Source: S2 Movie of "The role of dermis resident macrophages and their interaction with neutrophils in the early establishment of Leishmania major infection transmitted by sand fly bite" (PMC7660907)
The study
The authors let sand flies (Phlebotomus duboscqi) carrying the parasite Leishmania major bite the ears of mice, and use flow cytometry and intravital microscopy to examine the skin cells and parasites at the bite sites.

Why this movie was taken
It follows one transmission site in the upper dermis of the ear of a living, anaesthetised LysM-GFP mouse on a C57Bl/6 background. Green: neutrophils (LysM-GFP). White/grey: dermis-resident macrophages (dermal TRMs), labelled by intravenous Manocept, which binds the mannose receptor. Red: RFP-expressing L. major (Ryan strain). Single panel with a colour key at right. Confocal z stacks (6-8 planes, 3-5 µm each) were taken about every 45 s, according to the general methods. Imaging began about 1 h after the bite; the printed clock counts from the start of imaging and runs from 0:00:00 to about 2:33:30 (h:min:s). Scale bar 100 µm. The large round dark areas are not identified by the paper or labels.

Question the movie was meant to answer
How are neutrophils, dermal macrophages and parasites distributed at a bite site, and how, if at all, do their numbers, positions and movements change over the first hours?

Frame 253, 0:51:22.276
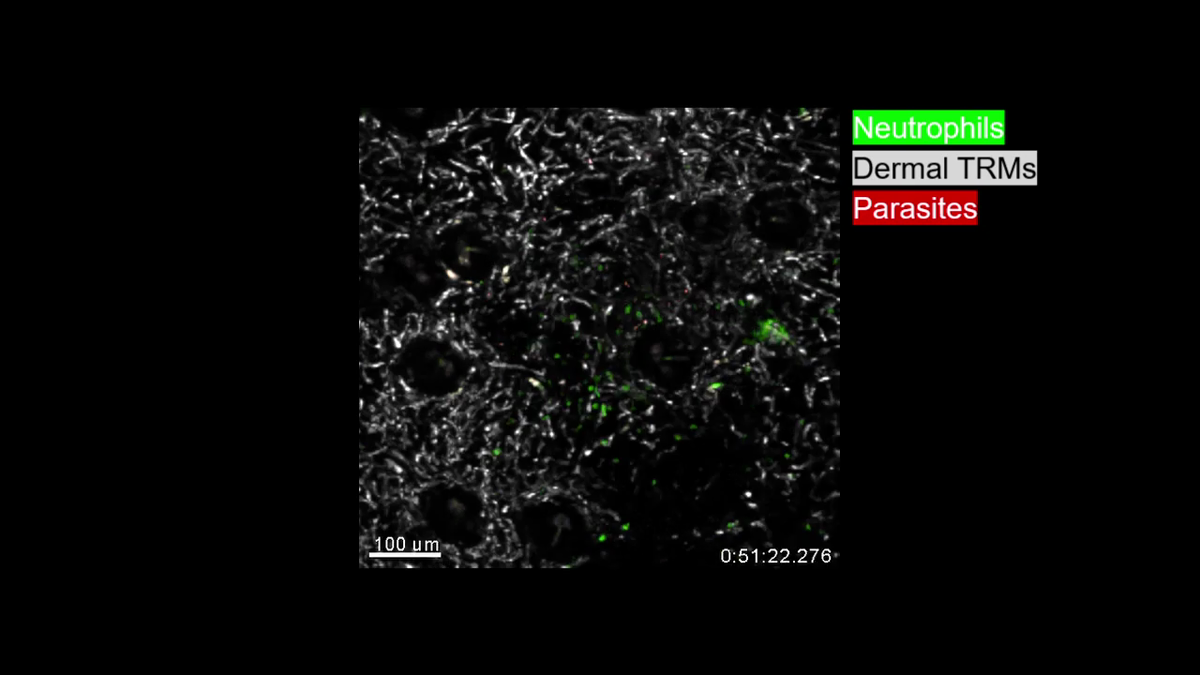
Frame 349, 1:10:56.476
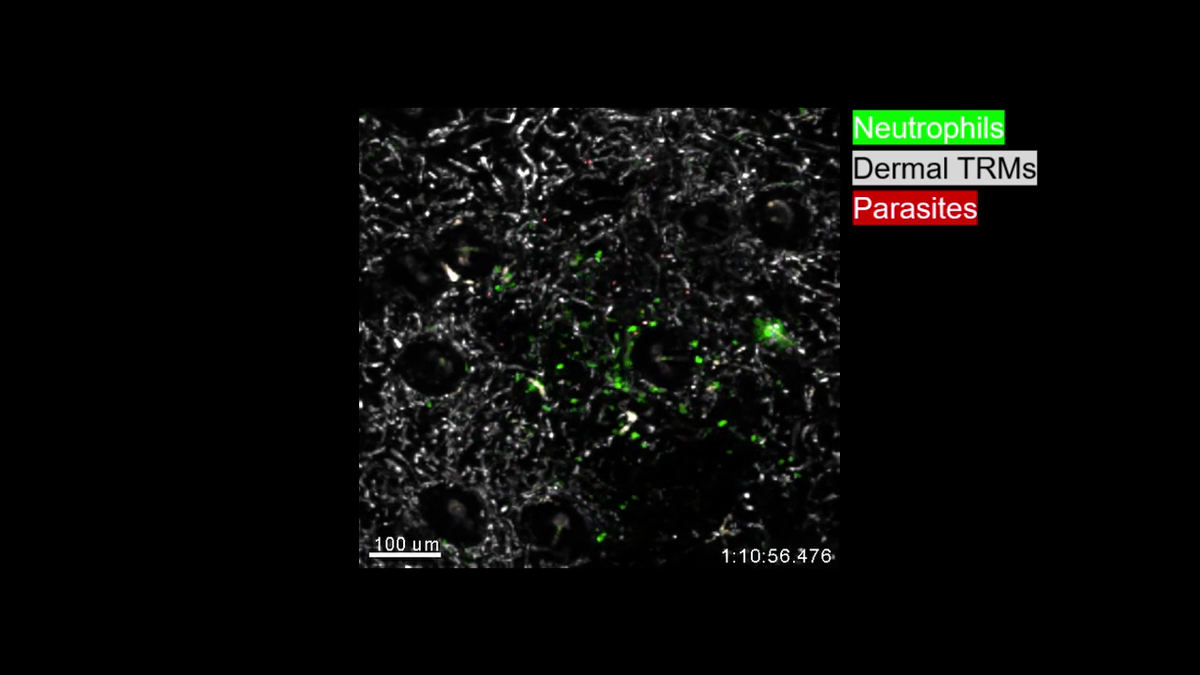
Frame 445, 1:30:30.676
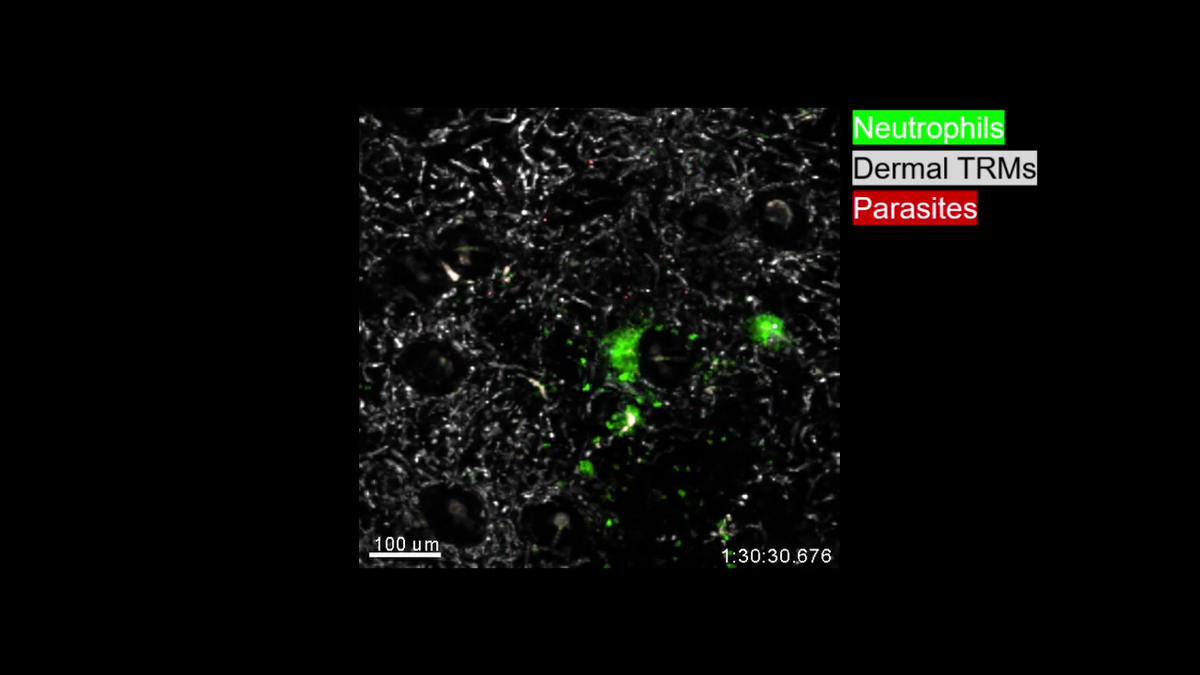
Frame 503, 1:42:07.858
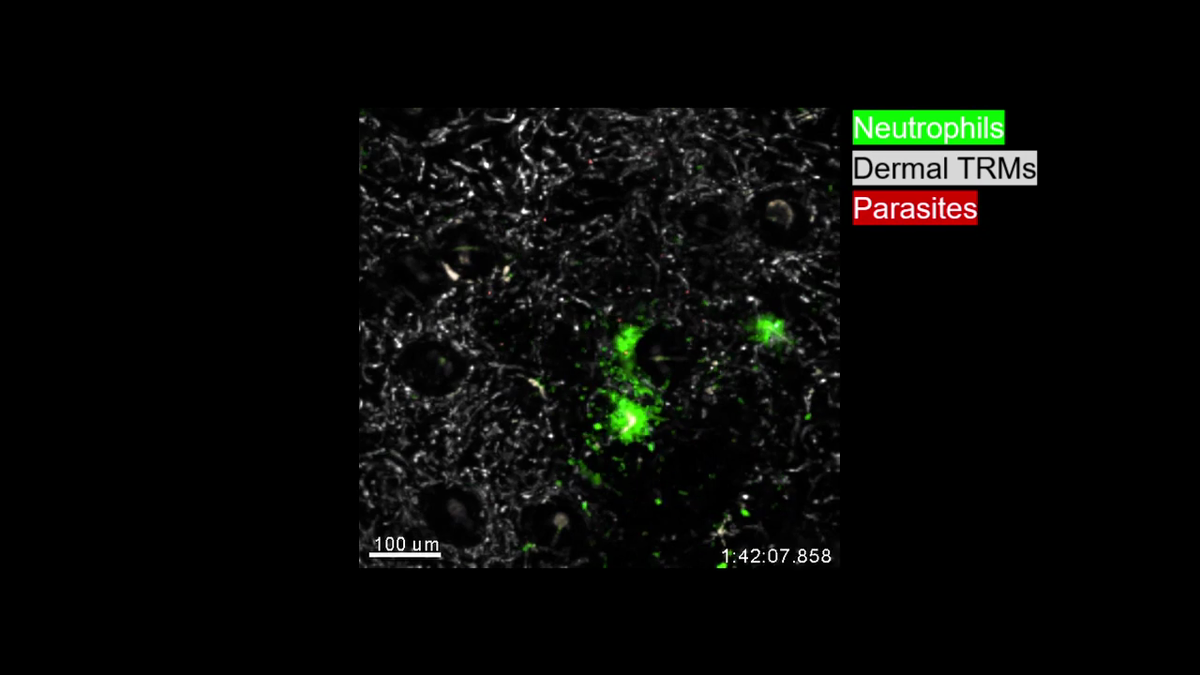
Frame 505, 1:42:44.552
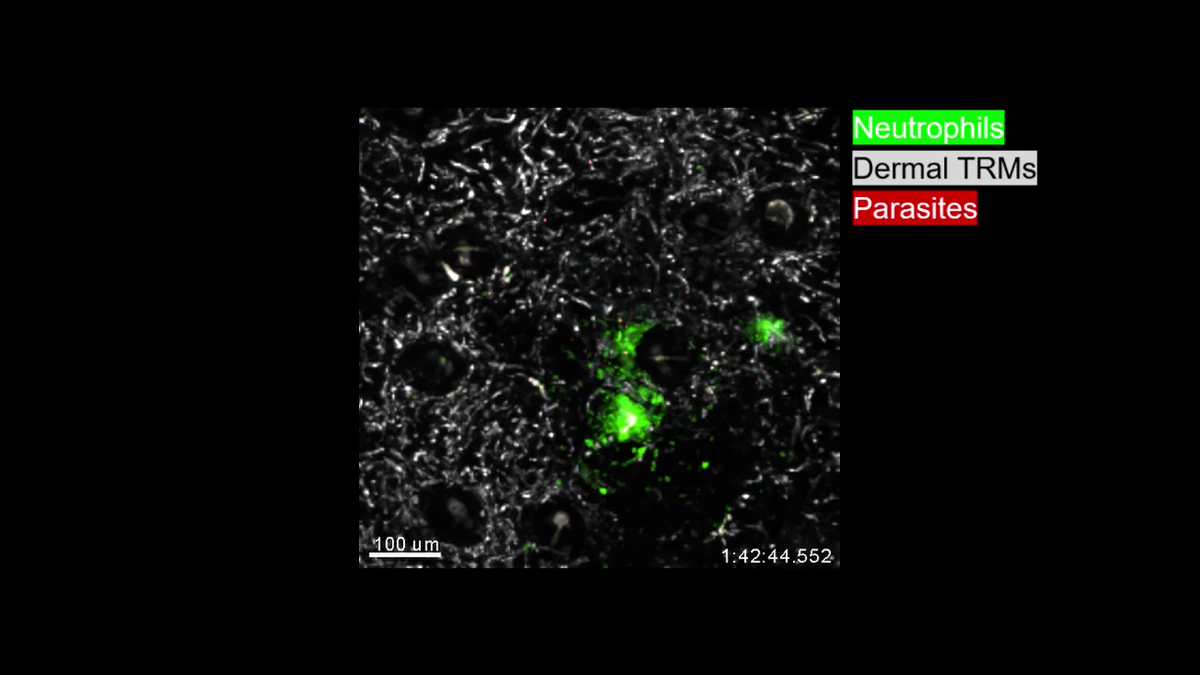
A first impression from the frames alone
A body giving signal in all channels enlarges well before the dominant swarm and becomes its fixed centre. Frames: a small elongated multi-signal spot is touched by LysM-GFP cells at about 0:57. It gains a large bright part between about 1:01 and 1:06. It stays only lightly attended until about 1:27, then becomes the centre of the largest swarm. Knowledge: a single dying cell or focal damage can start neutrophil swarms. Inference: this may be a resident cell, perhaps a macrophage, that dies or is damaged during imaging, with a lag of roughly 20 min before swarming. Neutrophil contact before the enlargement raises the possibility that the first visitors helped cause the damage. Debris, a hair fragment or slow depth drift could also explain it.

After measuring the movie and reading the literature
Bright body swells before neutrophils swarm onto it
In one mouse ear bitten by sand flies, a bright body swelled within about five minutes beside a resident macrophage, and roughly twenty-five minutes later the largest neutrophil swarm in the field formed on that spot; what the body is, and whether it caused the swarm, is untested.

The decisive tests could not be run: z planes, a death dye, and an unbitten ear imaged with the same laser. What follows is one event in one movie, and its cause is untested.

Neutrophil swarms need a starting point. The authors presume it is the vascular wound left by the fly. The movie shows something more specific where the largest swarm forms.

The site has two parts. A small cream spot is not seen in the rather dim first frame, is a trace by about 2 min, and brightens until 50 min. Neutrophils gather on it at 56-60 min. At 1:01 a dim yellowish patch appears about 20 µm away, beside a thin macrophage process. One time point later the macrophage-label channel rises there, and within about five minutes there is a body of about 150 µm², later about 265 µm² when the parts merge. Green area around it stays low until about 84 min, then climbs from 3.5% to 70% by 97-105 min. From frame 505 to 601 the swarm is centred within about 5 px of the body. So the observation stands, with corrections: the first spot is nearly as old as the recording, and 'all channels' is mostly macrophage channel plus roughly 10% red and green.

Several measurements go against a strong reading. Only 2 of 10 tracked cream bodies became swarm centres, and 3 of 5 sizeable clusters sat on one. An older cluster 100 µm above was larger at first and shrank as this one grew, and at frames 475-489 the two are merged, with a centroid well away from the body. One of four neighbouring macrophage spots halved while the body appeared, although shift was at most 0.3 px, so a local depth change is not excluded. Nearly 40 patches gained signal in the sensitive test; this was the largest. None of three other movies allowed a fair test.

My best reading is a focal injury or dying cell at a resident macrophage. This would be a new case of a known kind: the nearest paper I opened describes swarms onto tiny laser lesions in mouse ear dermis, and others show pioneer cells or necrotic tissue seeding swarms. Engulfment of a neutrophil is possible, but I could not track one in. Imaging light could be the origin; a red streak in frame 5, 35-40 µm away, is suggestive but may be a glitch.

Figure 2B contains the body inside its yellow circle; the passages I read do not mention it. If imaging light or secondary cell damage fixed this swarm, 'presumed vascular wound' would be the wrong label, but these data cannot say so.

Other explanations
The rivals overlap and do not sum to 100%.
1. Macrophage engulfing a visiting neutrophil or debris (about 20%). For: a dim yellowish patch one time point before TRM signal rises (frames 301 -> 305), similar patches nearby at 293 and 295. Against: absent at 299, no track links them; B becomes far brighter than neighbouring macrophages.
2. Laser-heated pigment or phototoxic injury as the origin (about 30% as cause). For: C57Bl/6 background, repeated scanning, A first seen after imaging starts, new cream spots later at (596,445) and (639,459); a one-line red streak in frame 5 starting about 35-40 µm from A. Against: one streak only, possibly a detector glitch; frame 1 is dimmer, so A's late start is uncertain; power reported as 0.5-3%. Not testable without an unbitten ear.
3. Depth change or tissue bulging (about 15%, raised because neighbour (649,412) halved as B appeared). Against: stepwise growth, at most 0.3 px shift, other neighbours steady.
4. Hair or fibre (about 3%). Against: irregular swelling on a cell process. The smaller right-hand swarm does contain a hair-like rod.
5. Swarm location independent of the body: vascular wound as the authors presume, or relocation from the older cluster 100 µm above (about 25%). For: that cluster was larger at frame 431 and shrank as this one grew. Against: close centring on the body.

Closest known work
Nearest opened: PMC10777075, which describes and illustrates neutrophil swarms onto small laser lesions in mouse ear dermis. Same: tissue, swarm phases, focal lesion. Differs: deliberate lesion, no bite, no macrophage label in the passages read. Left as new: one unplanned body at a fly-bite site, bright in the macrophage channel, swelling about 25 min before the swarm that forms on it.
PMC8298094 (opened): zebrafish pioneer neutrophils release chromatin and become the swarm focus; it cites mouse work linking arrest and death of early neutrophils to swarm onset. Differs: the focal cell is a neutrophil, mechanical wound.
PMC7372224 (opened): zebrafish; contact with necrotic tissue triggers calcium signals and swarming, clusters by 20 min after laser wounds; cites macrophage cloaking. Differs: deliberate injury, fish.
PMC8648768 (search result only): cites Uderhardt 2019 on macrophages cloaking microlesions; the primary paper was not opened.
PMC7660907 (source, opened): same swarm, body not discussed in passages read.

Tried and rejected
The refocus at frame 253 as the sole cause: rejected, part B grows ten minutes later; slower local depth change is not rejected. 'Every cream body becomes a swarm': rejected, 2 of 10 tracked. 'Every cluster has a cream body': rejected, 3 of 5. Tracking a dim neutrophil into the site before B: not established; the frame-301 patch was the largest (18 px) of all transients logged up to that time, in a field averaging about two per time point. Growth test in S1: failed because of motion. First crop was misplaced.

